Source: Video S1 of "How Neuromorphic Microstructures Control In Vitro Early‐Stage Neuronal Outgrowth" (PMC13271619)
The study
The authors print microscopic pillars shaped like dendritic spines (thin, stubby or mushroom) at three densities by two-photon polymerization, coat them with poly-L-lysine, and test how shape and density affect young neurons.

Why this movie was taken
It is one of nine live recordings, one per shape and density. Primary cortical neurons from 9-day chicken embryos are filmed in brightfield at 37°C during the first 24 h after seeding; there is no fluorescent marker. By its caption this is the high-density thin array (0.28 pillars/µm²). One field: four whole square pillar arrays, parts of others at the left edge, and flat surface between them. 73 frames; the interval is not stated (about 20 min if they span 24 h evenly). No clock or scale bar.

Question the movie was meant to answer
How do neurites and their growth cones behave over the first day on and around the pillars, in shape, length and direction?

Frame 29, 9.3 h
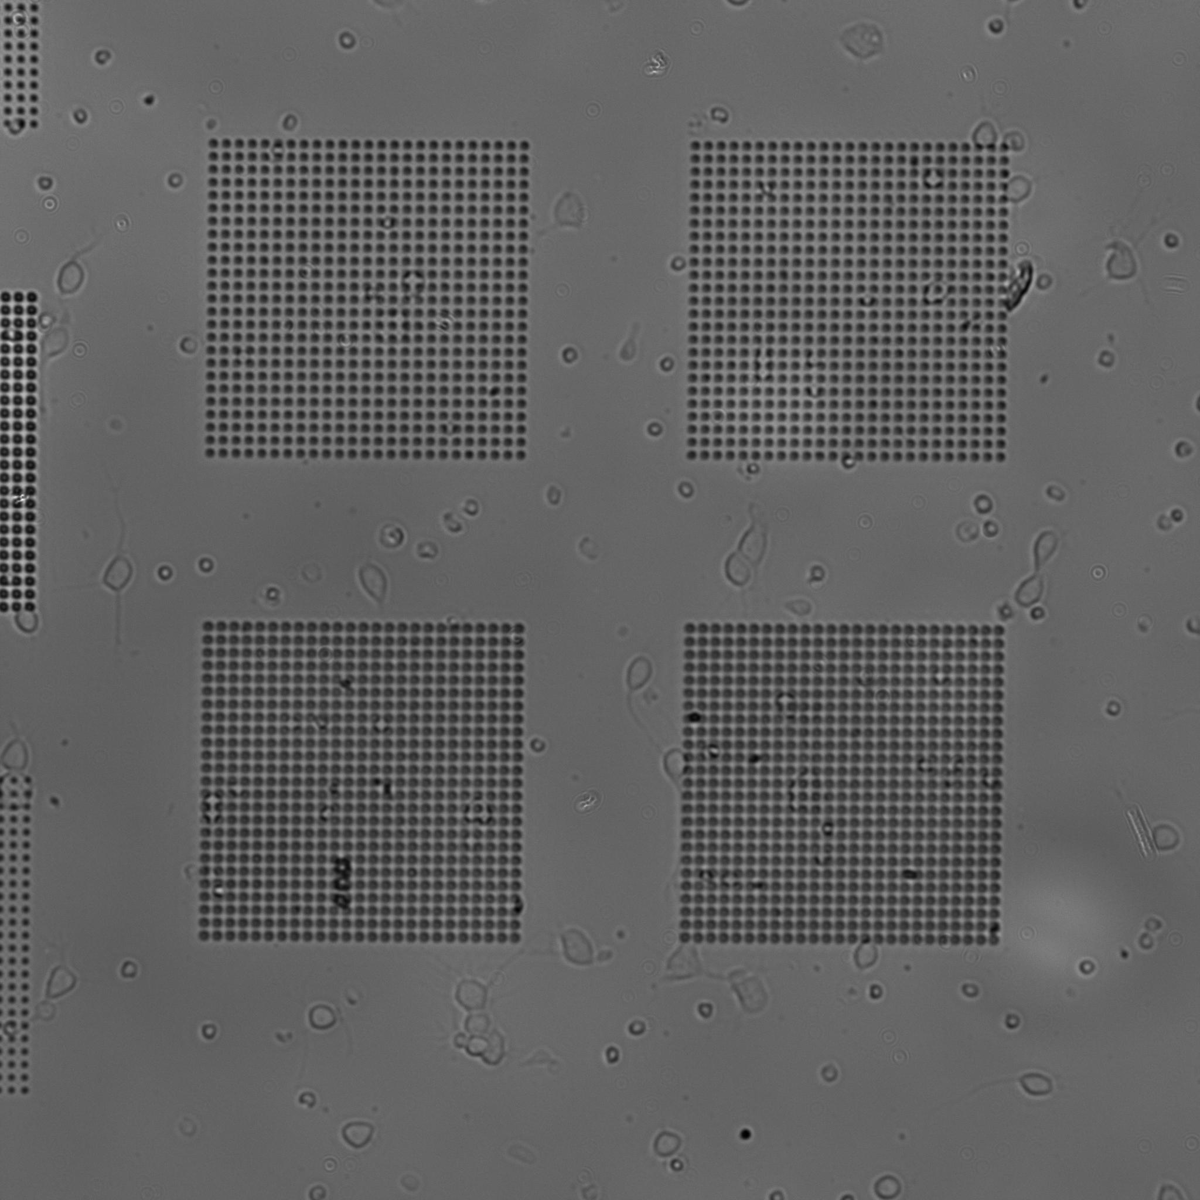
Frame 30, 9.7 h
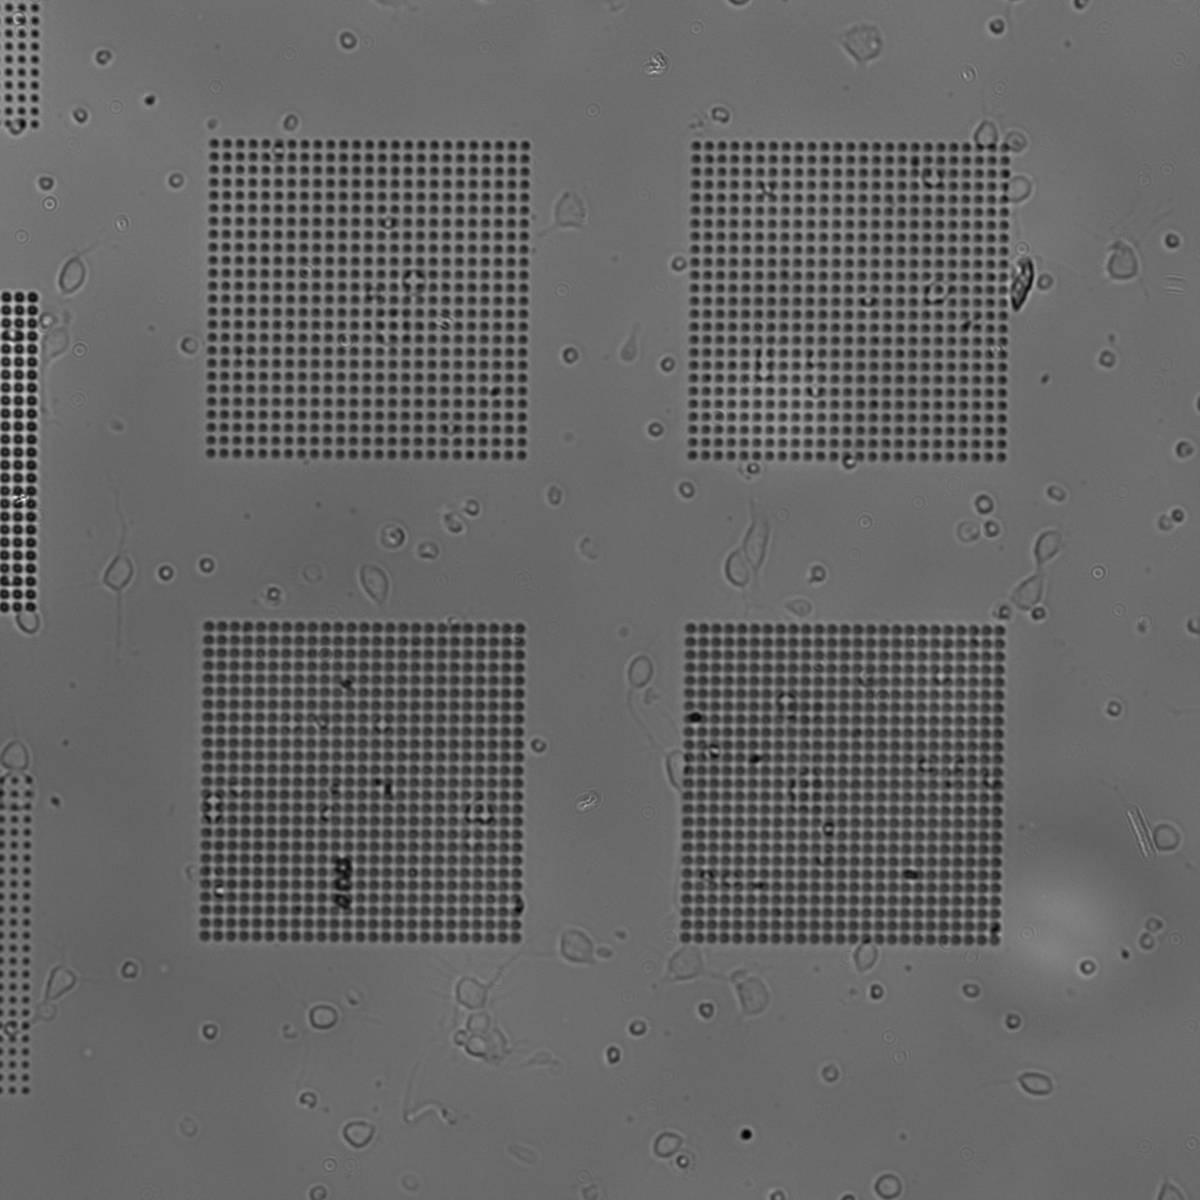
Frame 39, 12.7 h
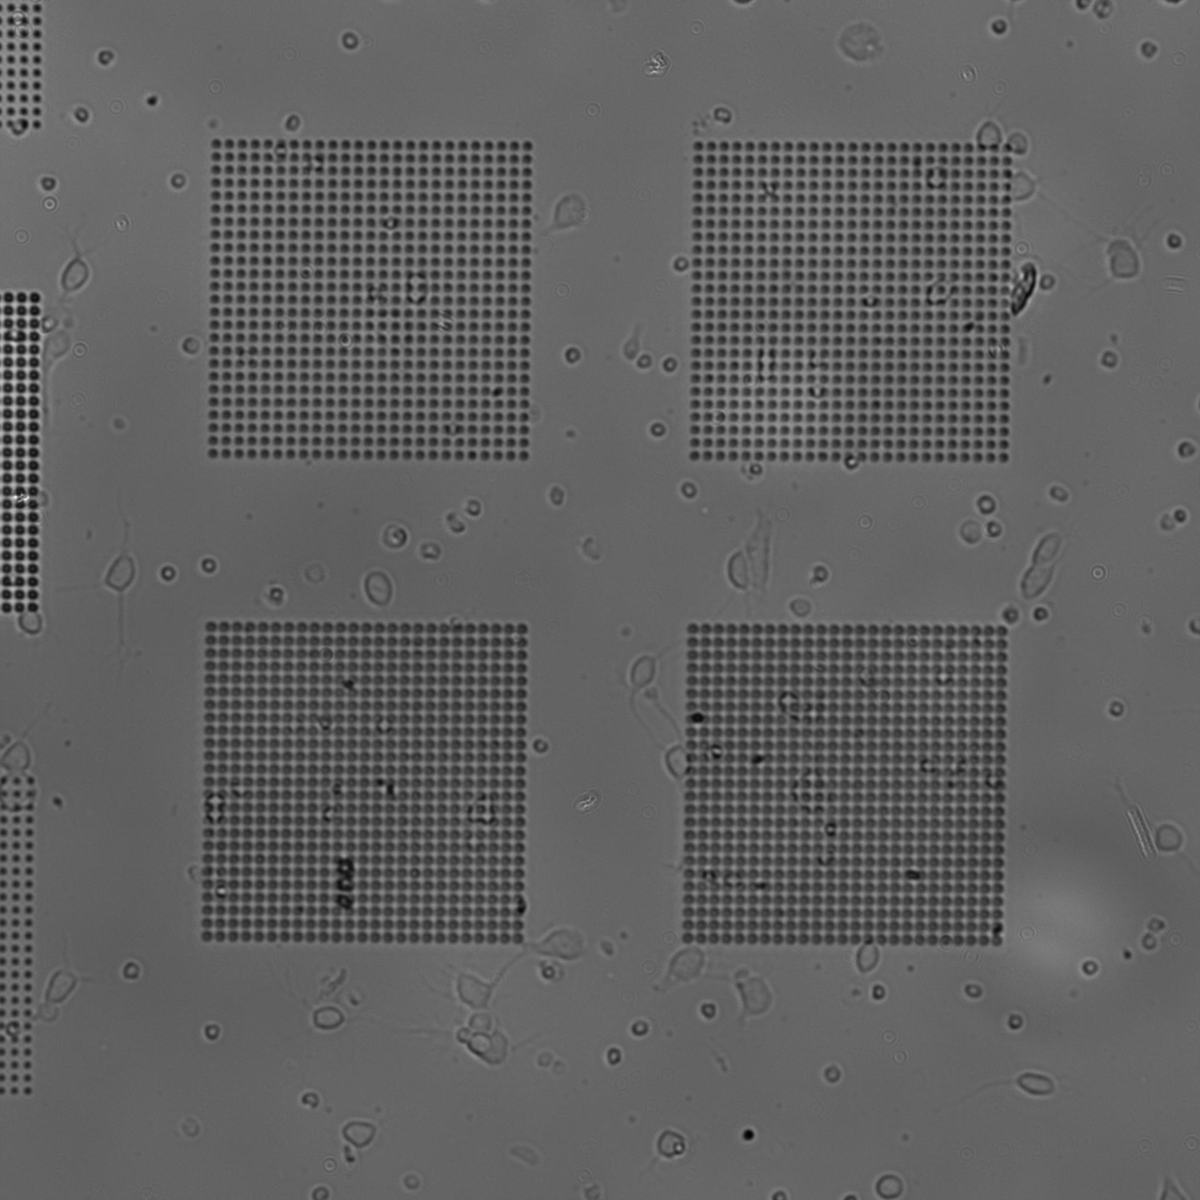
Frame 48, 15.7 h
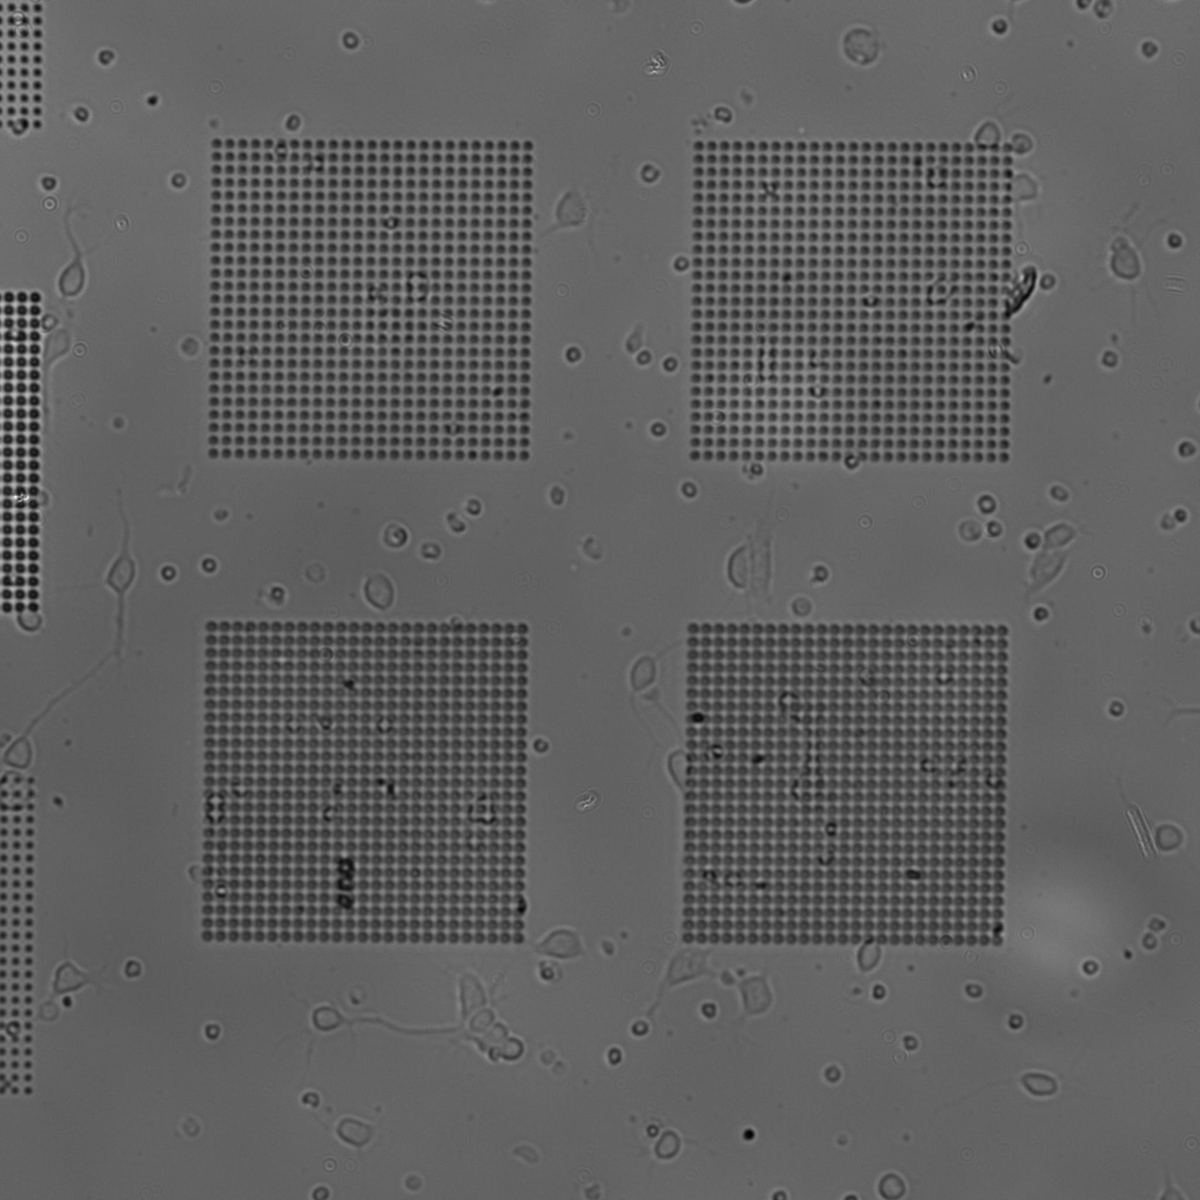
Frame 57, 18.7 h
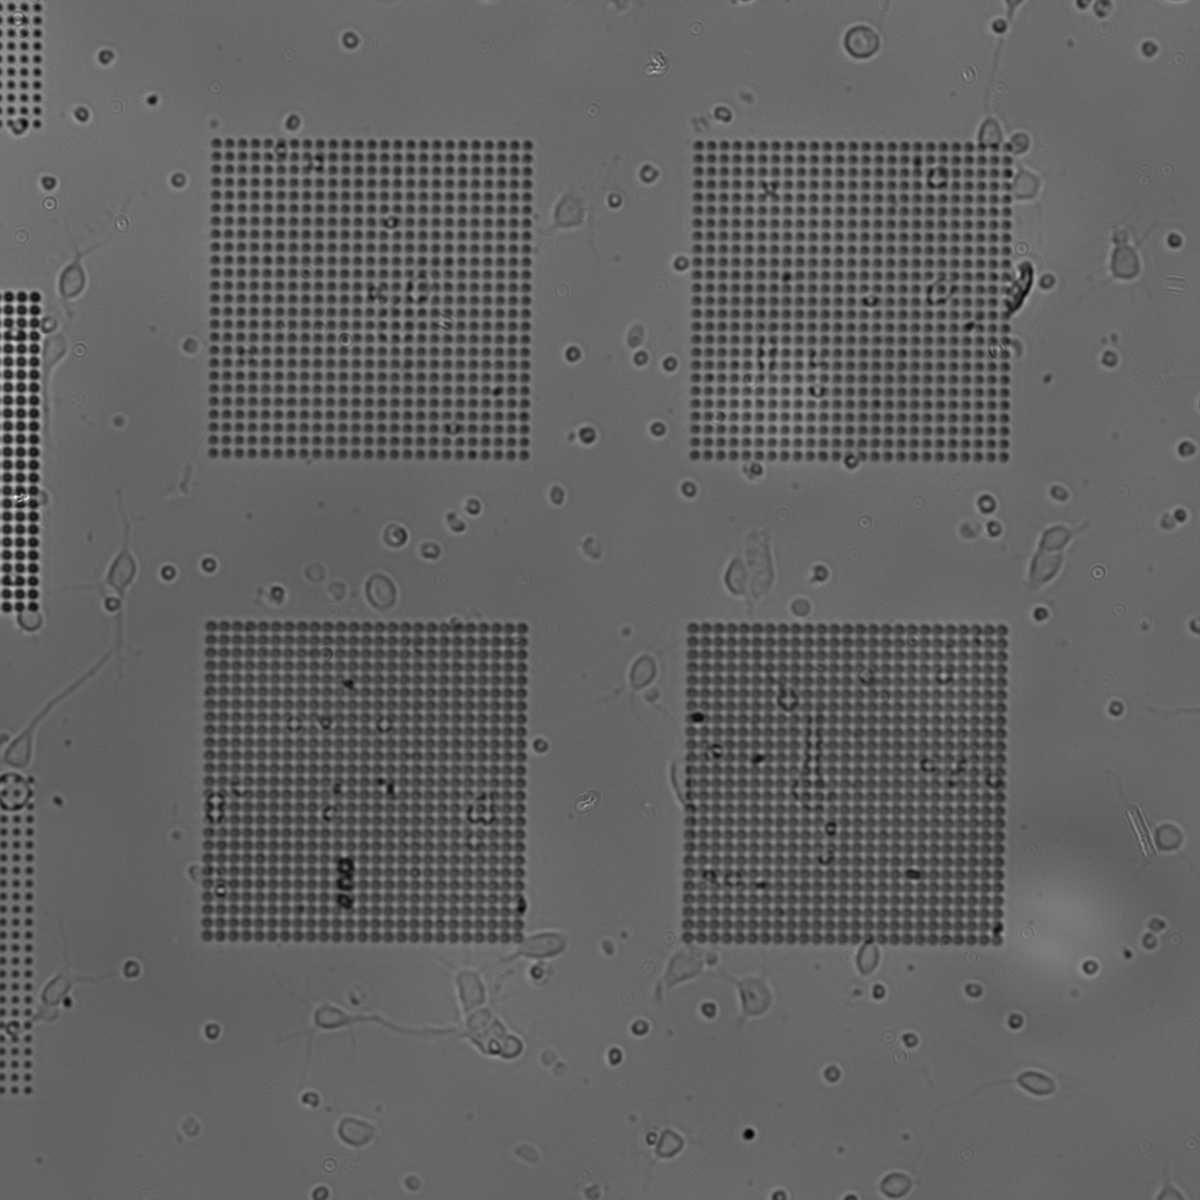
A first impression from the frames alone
A soma goes in and out of the pillar boundary several times. Seen: its exposed outline is a sliver near 10.3 h, fuller around 11 to 13 h, a sliver again near 14.3 h, fuller near 15.7 to 16.3 h, a sliver around 17.7 to 18.7 h, a teardrop outside at 19.7 to 21.7 h, then narrower at 22.3 h. The notes call this back and forth but not a repeated cycle. Inference: pull from the shared neurite outward may compete with adhesion, or with a process just inside the outer posts, pulling inward. That would make the edge a mechanical trap with two favoured states. A strict period is not established.

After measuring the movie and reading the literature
Edge-lodged nerve cell flattens and rounds three times
One young nerve cell lying against a block of tiny pillars became narrower and longer along the edge and then rounded up again three times, each recovery coming with thickening of a neurite joining it to a neighbour, without the loss of visible area expected if it had slipped in among the pillars.

What cannot be tested comes first: the movie carries no force, actin or depth signal, so the cause of the behaviour is open, and everything below concerns one cell and three events.

A neuron lies against the left edge of a dense pillar array, joined by two neurites to a neighbour on flat ground. The first reader saw its exposed outline alternate between sliver and fuller shape. That is real. Exposed width starts at about 17 px, falls to 12-13 px at frames 32, 43 and 57, and recovers each time. Focus is stable over this period, and the neighbour's shape, traced in the same frames, varies far less.

The meaning differs from the first reading. If the soma slipped into the array, its exposed area should drop by over a third. It stays near 416 px2 with 6% variation while width and length along the edge trade off. In all three recoveries the upper end moves back towards the neighbour. The better description is a body that spreads along the edge and rounds up again. Some hidden movement under the posts remains possible; a weak brightness correlation one gap inside (0.36) points that way.

The shared neurites are involved in part. One or both thicken in each of the three recoveries, and frame-to-frame changes in neurite strength and width agree at 0.54. But three results limit this. In the first 29 frames the soma is wide with thin neurites in 27 of 28 frames, so thick neurites are not needed for the rounded state. In the later frames 10 of 44 disagree. And neither signal leads consistently: the neurite comes first or together in the rises, and last in one fall. Pull by the neurite is therefore no better supported than a shared contractile cycle in soma and neurite. Two favoured states were not established, and three events cannot give a period. Pillar shifts gave no trustworthy force reading.

It did not recur: two edge somas in the stubby movie did not alternate, and one in the mushroom movie moved to the edge and stayed, though none had this tether.

The source paper's text and all five figures deal with neurites, growth cones and fixed cells; the supplementary pictures could not be displayed, only their captions read. The nearest known work is on actin waves that widen neurites, may create tension, and form part of a soma-driven oscillation. What remains new is the setting. This is a modest lead for a labelled, faster recording.

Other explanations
1) True entry into the array and exit (reader). For: width falls to 12 px; brightness one gap inside the array correlates weakly with width (rho 0.36), which could be a hidden part of the cell or halo. Against: area is conserved and the gap signal does not follow the soma's upper end (-0.11). About 15%; cell material under the posts cannot be seen.
2) Mechanical trap with two favoured states (reader). Width and top position favour one Gaussian over two (BIC 185.8 vs 194.8; 239.8 vs 250.8). Against this, aspect favours two (75.4 vs 85.6) and top weakly favours three (235.9); frames are autocorrelated. Not established, about 10%.
3) Common cause: one actomyosin cycle both rounds the soma and thickens the neurite, with no pull. Fits the lack of consistent lead. About 35%.
4) A process lower along the edge does the active pulling (flattening), and recovery is passive. A tail is seen but not separable from the posts' bright rim. About 20%.
5) Focus, illumination or drift. Neighbour constant, focus stable. Under 5%.
6) Regular cycle: minima 11 and 14 frames apart, maxima 12 and 14 (about 4-5 h at the assumed 20 min per frame); three events cannot show a period.
Percentages overlap because several can hold together.

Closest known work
PMC4805541 (opened, passages): actin waves transiently widen neurites in cultured hippocampal neurons; transport bursts decay in about 30 min. Same: transient thickening. Differs: actin imaged, no soma at a pillar edge.
PMC5372798 (opened, passages): actin waves from the soma, mean intervals about 23-91 min by stripe width; suggested to create tension. Differs: shorter intervals, patterned single cells.
PMC13538037 (opened, passages): soma-driven ARP2/3-actomyosin oscillation coordinates neurite retraction and extension in cortical neurons; nearest for a common cause. Differs: no neighbour tether or pillar edge in the passages read.
PMC11790904 (opened, passages): leading-process extension raises membrane tension and triggers soma translocation. Differs: one-way migration.
PMC7490296 and PMC5180168: search summaries only, not opened.
Left as new: only the setting, one soma at a pillar edge changing shape reversibly alongside neurite thickening.

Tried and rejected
Threshold-and-fill segmentation failed on the open outline; replaced by path tracing. A neurite lead suggested by level correlations (0.79-0.80 at 1-2 frames) was dropped after event timing and frame-to-frame changes showed no consistent lead. The idea that thin neurites mean a flattened soma was dropped because early frames contradict it. Post deflection: outermost posts seem to shift (SD to 0.44 px, |rho| to 0.88) but the soma outline overlaps them; second-column posts at y 142 and 155 also shift (SD 0.19-0.24 px, rho about -0.5 and 0.4), near debris, while most others are at about 0.05 px. Neither proves nor excludes force. Two states and periodicity not established. A dark bead travelling from the neighbour's side to this soma in f68-72 comes after the three events.

